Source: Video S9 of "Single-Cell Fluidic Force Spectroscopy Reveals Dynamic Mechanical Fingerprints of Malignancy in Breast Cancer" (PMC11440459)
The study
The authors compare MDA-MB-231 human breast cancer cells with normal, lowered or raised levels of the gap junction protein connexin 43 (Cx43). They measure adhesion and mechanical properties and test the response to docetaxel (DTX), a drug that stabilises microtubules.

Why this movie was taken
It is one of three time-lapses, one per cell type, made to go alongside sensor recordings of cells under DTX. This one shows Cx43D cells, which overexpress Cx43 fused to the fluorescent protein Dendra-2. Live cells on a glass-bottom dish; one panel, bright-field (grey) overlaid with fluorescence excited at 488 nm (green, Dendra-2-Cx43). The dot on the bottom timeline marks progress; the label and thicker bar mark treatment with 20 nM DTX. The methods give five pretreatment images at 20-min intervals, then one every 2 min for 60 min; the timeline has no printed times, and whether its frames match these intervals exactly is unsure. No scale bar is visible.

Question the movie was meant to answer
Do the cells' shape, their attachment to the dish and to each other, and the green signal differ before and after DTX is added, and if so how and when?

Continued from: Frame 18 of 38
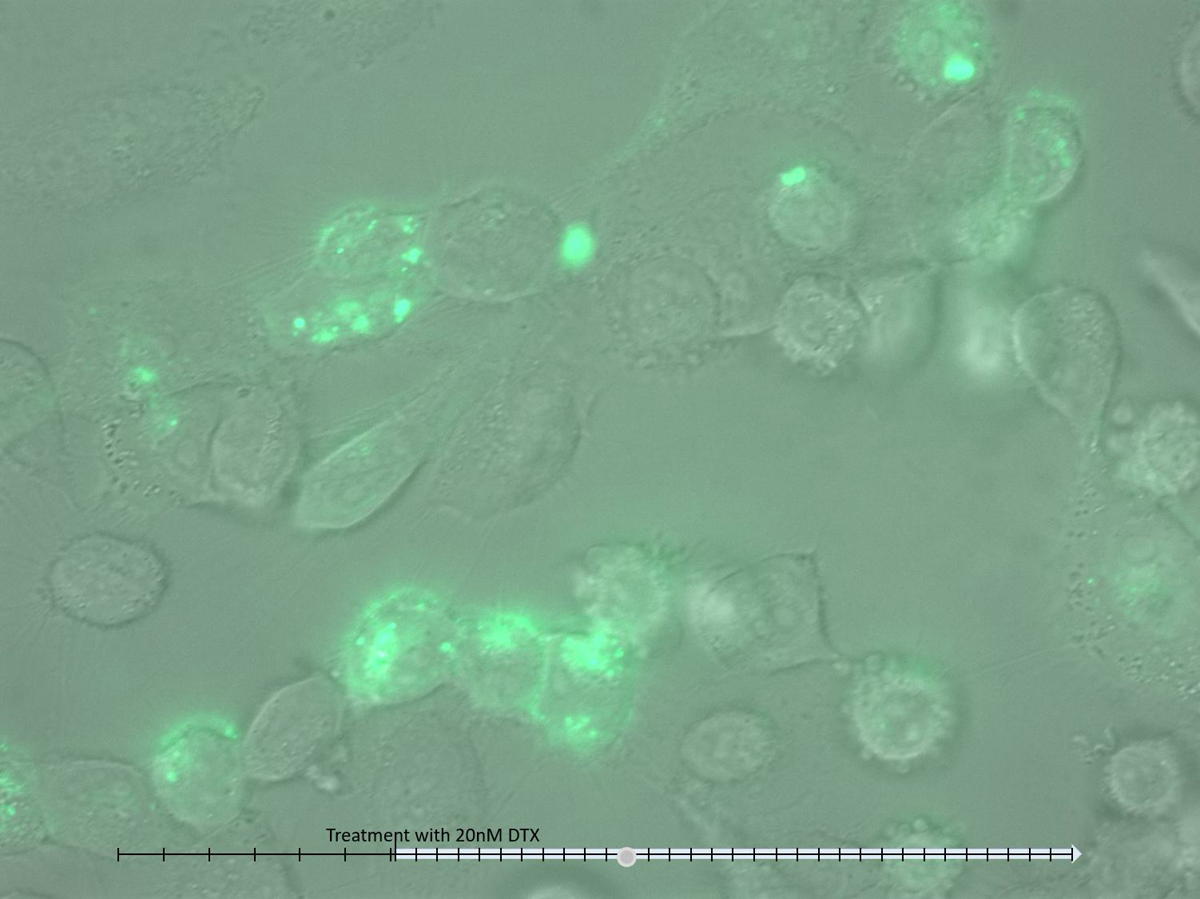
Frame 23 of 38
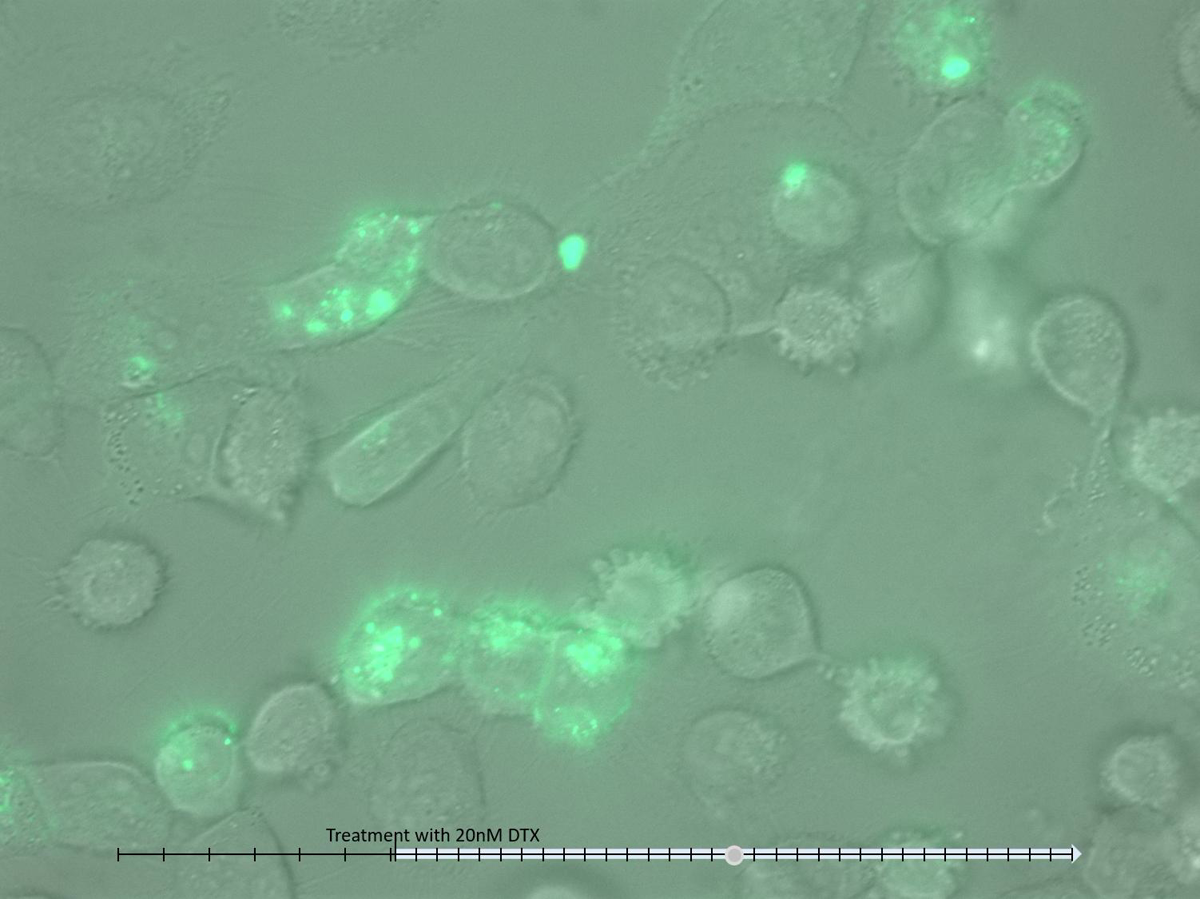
Even the flat holdouts are now giving up spread area, roughly halfway through the docetaxel period. The cell beside the former spindle cell stays thin at first, then draws in steadily to a thick oval fringed with spikes. This gradual withdrawal fits progressive adhesion loss under cortical tension. The cell linked to the lower rounded cell becomes a teardrop yet keeps that link, and the far-side teardrop narrows its tail, so residual attachments outlast spreading.

The isolated unlabelled oval cell rounds up and turns knobbly, and other rounded cells carry crowns of short, fairly even projections. Some may be membrane folds left over from lost spread area rather than true blebs, which amends my earlier labels; osmotic shrinkage is another possibility.

Dendra-2-Cx43 puncta pack closer as the upper group contracts, without a clear overall change in signal. The line between the lower labelled neighbours persists as a beaded boundary, consistent with continued contact but not proof of coupling. More cells are rounding, but the field as a whole changes less from frame to frame than it did just after drug addition, as if one burst of contraction were running down while the last adhesions yield. A docetaxel contribution fits this timing, and so does the disturbance of adding it.

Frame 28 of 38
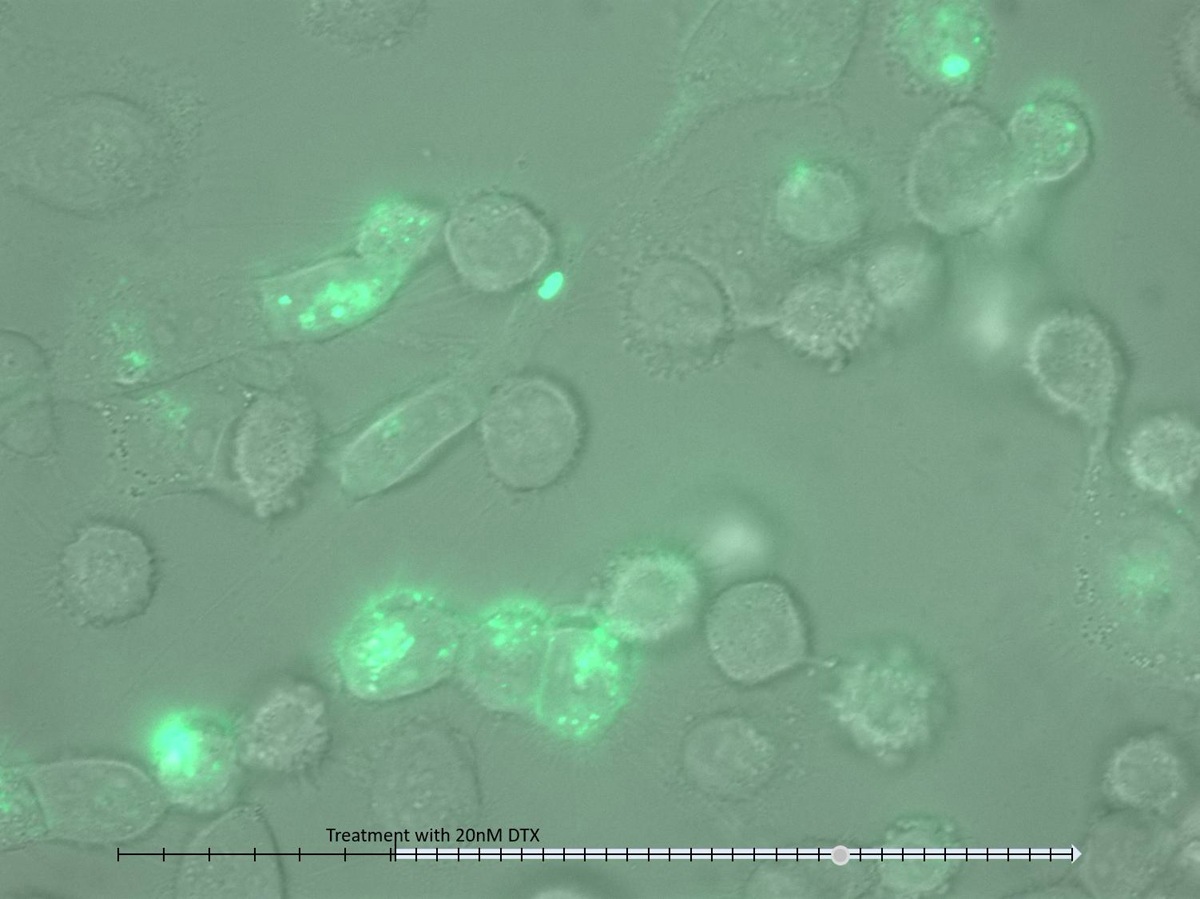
Cells are moving from losing adhesions to settling into near-spheres as cortical tension rounds them. The oval cell beside the former spindle cell gradually becomes circular with only a short fringe, and the unlabelled cell beside the upper labelled group rounds too, narrowing that contact. The bright Dendra-2-Cx43 body near this cell slides past its margin toward the former spindle cell, to which a faint strand leads. Its tail pointed the same way at the start, so it probably sits on a retracting process of the spindle cell rather than on the cell it happens to touch. The cell linked to the lower rounded cell rounds further yet keeps its thread.

Surface projections change unevenly: one crown beside the lower labelled group shortens and smooths, while the lower-left unlabelled cell becomes knobbly. That suggests active cortex or membrane-fold remodelling rather than uniform progress to death.

A bright Cx43 mass appears late and abruptly in the lower-left rounded cell, too fast for synthesis; rotation or lifting into focus is likelier. The line between the lower labelled neighbours persists, so their contact withstands rounding. Docetaxel's contribution remains unresolved.

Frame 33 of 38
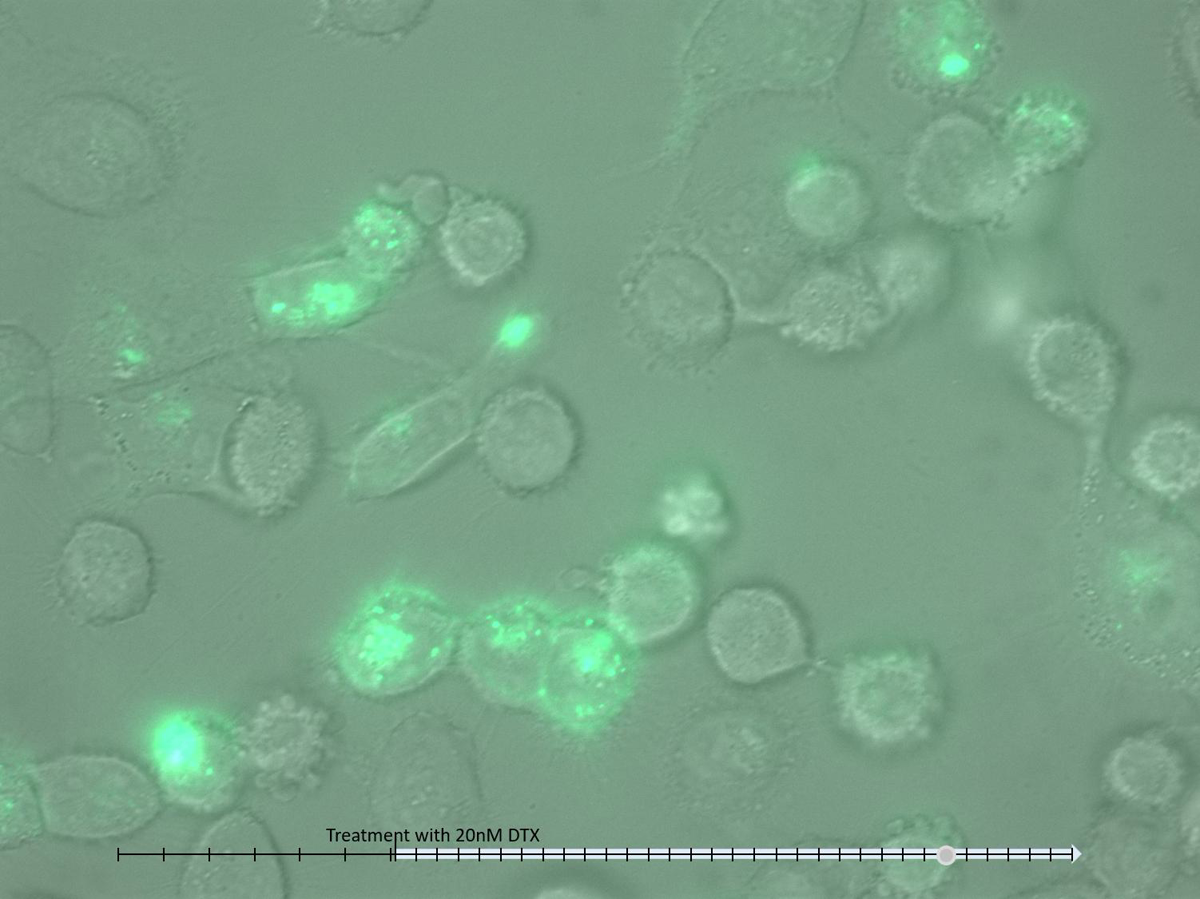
Rounded cells are now blebbing vigorously as cortical tension drives cytoplasm through weak spots in the cortex. The unlabelled cell beside the upper labelled group goes from smooth to knobbly, briefly throws out a long lobe, then draws it back into rounded blebs around a smaller body. Such rapid extension and recoil implies active actomyosin. The upper-right labelled cell turns knobbly late and abruptly, while the linked cell beside the lower rounded cell stays smooth. Early apoptosis is possible, but docetaxel usually kills over many hours. Raised RhoA activity would also give blebs, although blebbing preceded the drug.

The bright Dendra-2-Cx43 body parts clearly from the blebbing cell and continues along its thin strand toward the elongated labelled cell. This supports a process of that cell shortening and carrying the Cx43 with it.

The Cx43 line between the lower labelled neighbours becomes short and indistinct as one rounds up. They still touch, so the boundary is remodelling or tilting out of focus rather than clearly separating.

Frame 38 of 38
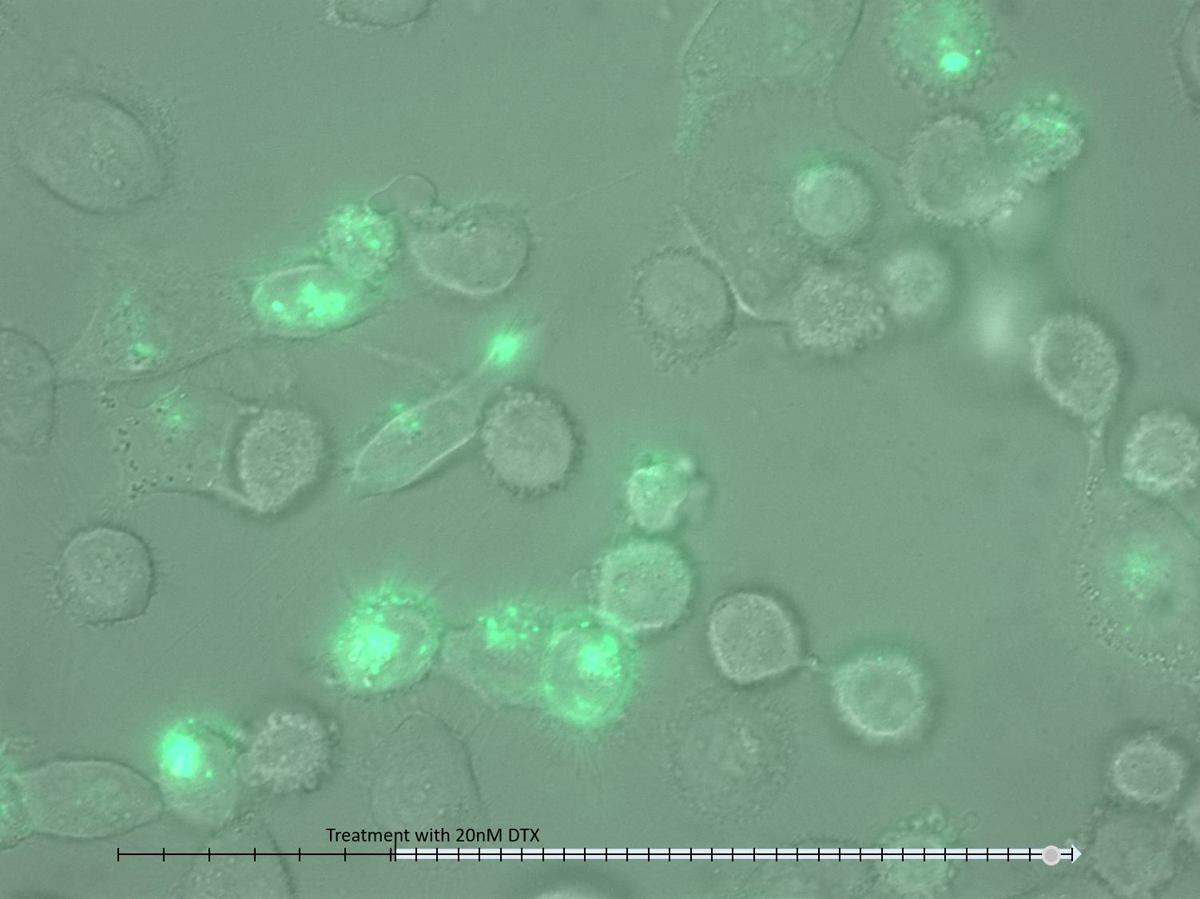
Most cells have settled into a rounded but still anchored state by the end, with tethers and fringes remaining, though a few hover out of focus as if barely attached. Local failure or relaxation of the cortex changes others. The unlabelled cell beside the upper labelled group rounds up, then broadens and pales, and its lobe becomes a thin-walled, clear balloon. Fluid entry after membrane damage could explain this, although cortical relaxation is possible. The round cell beside the elongated cell instead grows a fuller fringe.

The lobed body above the smooth rounded cell lifts out of focus, then reappears abruptly touching it. It can be followed back to the refractile body that lay over the central cell at the start, so it has been poorly attached throughout. Dendra-2-Cx43 is clearer there late, so it is probably a loosely attached labelled cell or cell remnant.

The bright Cx43 body draws back toward the elongated cell and frays, supporting a retracting process. One lower labelled neighbour flattens, its puncta confined to one side; contact remains, without a clear plaque. Overall, rounding increased after docetaxel but began before it, and Cx43 mainly rearranged with cell shape.

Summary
In adherent cells, adhesions to the glass and to neighbours resist cortical actomyosin tension; when adhesion weakens or tension rises, the cell rounds. Cx43 cycles between secretory compartments, membrane and degradation. At first (frame 1) most cells were flat, with Dendra-2-Cx43 mainly in internal puncta. By frame 6, roughly 100 min later if the stated intervals hold, several untreated cells had already contracted, and one was blebbing. Docetaxel begins at frame 7. The largest change between any two frames came next (frames 7 to 8), and by frame 9 contraction was widespread; by frame 13 (about 12 min in drug) some contacts had parted and blebs had enlarged; by frame 23 (about 32 min) formerly flat cells had become ovals and teardrops, although the overall pace had slowed. By frame 38 (about 1 h) most cells were rounded but still anchored, several by tethers or fringes; a few had lifted out of focus and a few stayed spread. Dendra-2-Cx43 mostly compacted with its cells. Tension outlasting adhesion probably explains the sequence. Taxanes can raise tension directly: in other work they freed GEF-H1 from microtubules, activated RhoA, and made MDA-MB-231 cells round and bleb quickly, though with paclitaxel at 10 µM (PMC13751295). Whether 20 nM docetaxel did so here is unknown. Blebs that extended and recoiled imply an active cortex, though one cell ended with a clear balloon, possibly from membrane damage.

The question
Partly answered. Shape and attachment clearly differ before and after docetaxel: frame 1 shows mostly spread cells, frames 13 and 23 progressive rounding and selective loss of contact, and frame 38 mostly rounded cells still held to the glass or neighbours. The change began before the drug (frames 4 to 6), jumped in the first treated interval and then ran down. The Dendra-2-Cx43 signal was rearranged: puncta crowded together, and a line between two labelled neighbours, faint at frame 1 and sharper by frame 6, persisted to about frame 28, then became indistinct (frame 33). The signal dropped at frame 7 but in the lower labelled group was back near its pre-drug level by frames 13 to 14, so that dip was not lasting loss; focus and detection changes prevent a claim about protein amount. The companion movies of the other cell types also show rounding, in one well before the drug, and a burst of change in the first treated interval, so neither feature is peculiar to these cells. Without a vehicle control, no movie here separates docetaxel from the disturbance of adding it, and this one does not show that cells were coupled.

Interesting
1. Rounded cells switch between knobbly and smooth surfaces: the lower right cell is crowned at frame 23 and nearly smooth at frame 38. Surplus membrane may be folding and being reabsorbed, or volume may be changing. The switch is clear, its cause uncertain. Membrane and F-actin markers, myosin inhibition and controlled osmolarity would separate these.

2. A bright Dendra-2-Cx43 body, which looks isolated at first but has a tail pointing toward the elongated cell, later travels along a strand and ends at the tip of that cell (frames 1, 28, 38). It may be Cx43 retained in a retracting process, or a fragment carried by it. I am moderately confident of the link with that cell. Membrane labelling with 3D imaging, then electron microscopy, would test it.

3. Two labelled neighbours stay in contact after losing spread area, while other cells separate. Cx43 may help hold them together, but cadherins or simple crowding could too; my confidence is low. Comparing separation times across Cx43 levels, with junction staining, dye transfer and a channel-dead, docking-competent mutant, would separate adhesion from coupling.

